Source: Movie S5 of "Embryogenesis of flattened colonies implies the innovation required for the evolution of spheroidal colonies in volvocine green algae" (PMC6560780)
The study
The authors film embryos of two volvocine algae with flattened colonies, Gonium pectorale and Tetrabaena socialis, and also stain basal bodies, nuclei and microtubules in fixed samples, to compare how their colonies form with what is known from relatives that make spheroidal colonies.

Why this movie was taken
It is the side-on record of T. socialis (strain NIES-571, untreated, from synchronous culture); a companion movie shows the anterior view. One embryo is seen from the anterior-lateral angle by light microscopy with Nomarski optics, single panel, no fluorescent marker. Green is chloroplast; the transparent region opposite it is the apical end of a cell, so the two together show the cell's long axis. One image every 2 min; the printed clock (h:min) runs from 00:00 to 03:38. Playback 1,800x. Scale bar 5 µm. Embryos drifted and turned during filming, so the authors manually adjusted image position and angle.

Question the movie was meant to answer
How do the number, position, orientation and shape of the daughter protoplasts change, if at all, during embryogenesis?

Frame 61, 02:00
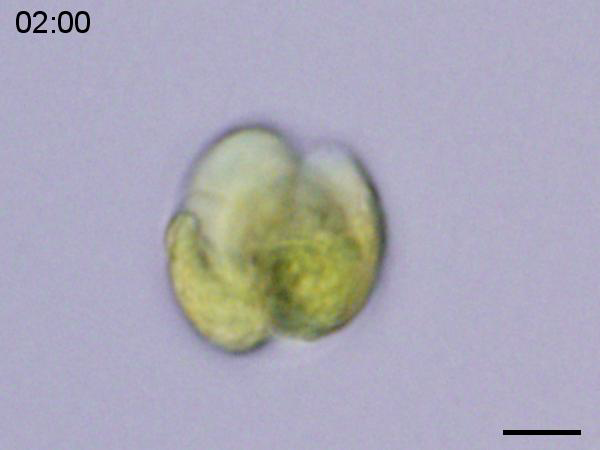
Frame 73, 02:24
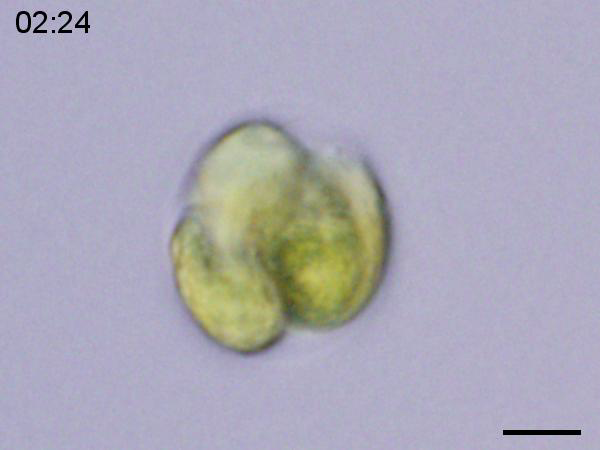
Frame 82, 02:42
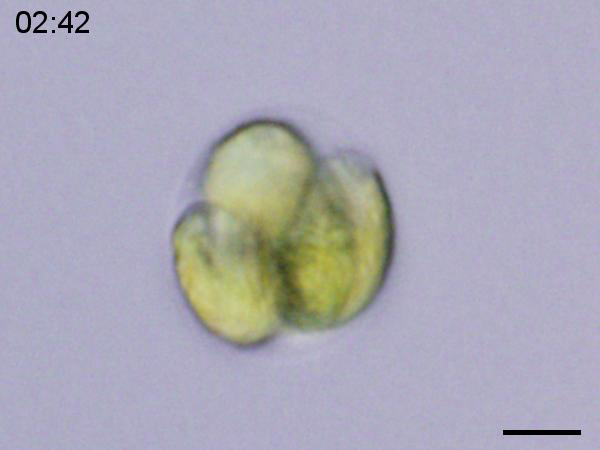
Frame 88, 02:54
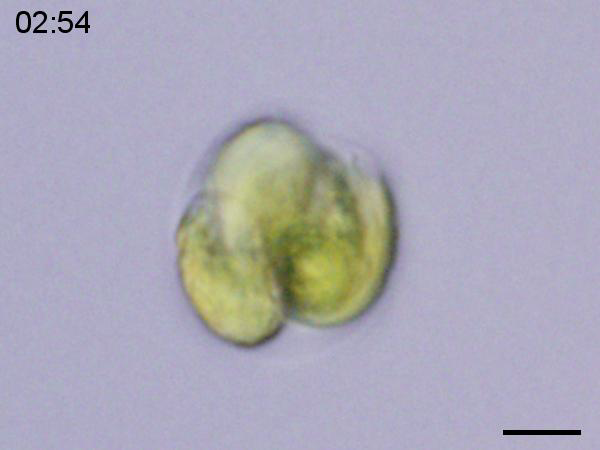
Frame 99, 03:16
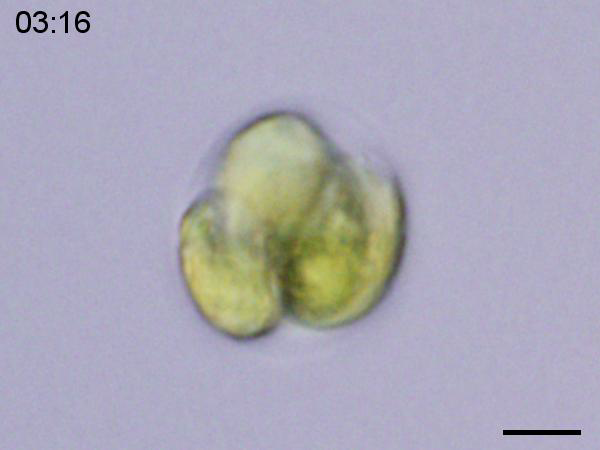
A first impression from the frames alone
Sister protoplasts stagger along the apical-basal axis after the second cleavage, and the basal stagger later partly reverses. Seen: the bases of the two halves are level before the second cleavage, differ by about 1.7 µm at frame 73, then only about 0.7 µm near the end. The apical step between the pale protoplast and the outer band stays clearly open, by eye at least as large as before. Inference: a tilt of the whole rigid group should change both offsets together, so relaxation at one end only suggests cells changing length or sliding locally, perhaps elastic recoil at cytoplasmic bridges or repacking as membranes separate. Notes 9 and 12 call the arrangement nearly fixed since 02:24, which hides this reversal. Only the absence of inversion and axis turning is well supported; strict immobility is not.

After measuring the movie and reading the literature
Apparent reversal of cell stagger is image rotation
In the one filmed four-celled alga embryo, a diagonal pair of cells slides slightly forward past the other, as the authors report, but the later apparent slide back appears only because the whole embryo turns about 11-14 degrees in the picture, and it disappears when that turn is removed.

Tetrabaena builds its colony by two cleavages. The authors report that one diagonal pair of daughters (A, A') then shifts slightly anteriorly past the other (B, B'). The first reader saw the basal stagger between the left lobe (B) and its right-hand neighbour (A) later shrink while the apical step stayed open, and inferred sliding or recoil.

What this cannot settle comes first. There is one side-on embryo, no depth data, and the end-on movie has no calibrated height, so repetition was not testable.

The measurement is right on screen. Base offset averages 0.04 µm in frames 38-42, 1.49 in 73-77 and 0.65 in 102-110, while the apical step goes 1.9, 2.7, 4.4 µm.

The interpretation fails. The group turns clockwise in the picture after frame 73, by 13.7° at frame 110 in a whole-group fit; an 8° synthetic turn came back as 8.00°. Since the left side carries both the higher apex and the lower base, lowering the right side opens one offset and closes the other. The reader's premise, that a tilt changes both together, does not hold here.

The critical test keeps the fitted and measured parts apart. Rotation fitted only to the top of the group leaves a base offset of 1.62 µm early and 1.75 late; 2 of 21 frames from 90 to 110 lie below the early mean and 0 of 21 by more than 0.3 µm. Rotation fitted only to the bottom leaves an apical step of 2.57 and 2.78 µm. Three cells fitted separately turn 11.6-12.2° at frame 109 and 10.3-11.7° at frame 110.

Some results went against a perfectly rigid picture. Single cells turn up to about 3.4° less than the whole-group fit. A and A' dip by 0.2-0.3 µm relative to B around frame 82, at a focus change; A is back by frame 85 and A' by about frame 100. A late increase of 0.35 µm that I first read from a check falls to 0.11 ± 0.08 µm once cell rotation is handled properly, so I claim no creep.

The early rise is also partly rotation, in the other sense. About 0.6 µm remains after correction, in the reported direction, although early registration is weaker (0.84).

The source reports and draws this shift (Figs 3, 5, 6, S5) and states that embryos rotated and angles were adjusted by hand. Whether drift or adjustment made this turn is untested. An earlier study found no significant relative movement and persistent bridges. Conclusion: in this embryo the reversal is an artefact of measuring along the screen, and the stagger is already published.

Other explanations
(1) Sliding back, cell-length change or recoil at cytoplasmic bridges as the main cause: about 2%. For: raw base offset falls 1.49 to 0.65 µm; one transient dip at frame 82 (A relative to B -0.31 µm, top-only derotated base 1.41 µm), but it falls at the focus change and is gone by frame 85 (-0.05 µm). A' relative to B is about -0.2 µm in frames 82-91, then recovers to +0.1. Against: held-out derotation leaves no net late loss. 
(2) Out-of-plane tilt or focus change as main cause: about 2%; as a minor contributor, likely. For: visible focus change near frames 78-82; residuals of a few tenths of a µm; whole-group fit gives 13.7° but single cells 10-12° at frame 110. Against: in-plane rotation alone removes the effect. 
(3) Segmentation error: about 1%. Contours follow the rims except in the faint apical notch on the right; texture registration agrees. 
(4) Early stagger also only rotation: partly true. An opposite turn of about 14° between frames 38 and 73 accounts for about 0.85 of the 1.45 µm raw rise; about 0.6 µm remains.

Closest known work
Nearest: PMC6560780 (source, opened): same embryo, same anterior shift of the diagonal pair; no reversal, as in the derotated pixels. 
PMC3859500 (opened at passages): T. socialis time-lapse, four protoplasts keep clover form 'without significant movement from one another' and bridges persist after flagella form; consistent with a rigid group, no axial stagger in the passages read. 
PMC5103382 and PMC5062935: seen in search only, not opened. 
What is left as new biology: nothing established; only the correction that the on-screen reversal is rotation.

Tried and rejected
My own earlier figure of a 0.35 µm late increase in stagger is withdrawn: the whole-group fit over-rotates by up to about 2.7° at frame 110 compared with single cells, and with the cells' own mean rotation the change is only 0.11 ± 0.08 µm. My earlier 'within 1-1.5°' held at frame 109 only; residual cell rotations reach -2.9° at frame 105 and -3.4° at frame 110. 
Frames 38 and 110 as a same-angle pair give a 0.7 µm shift, but frame 38 fits weakly (0.84). 
White padding as a record of the authors' rotation: only frame 38 shows any. 
S4 brightness and texture as a height proxy: uncalibrated, no positive control, not used; the lower-left cell goes 132, 161, then about 155, the last step against a steady trend, while upper-left keeps darkening. 
Band B' registration before frame 65 implausible (over 40 px on some frames), discarded; it also slips -7 px at frame 110.

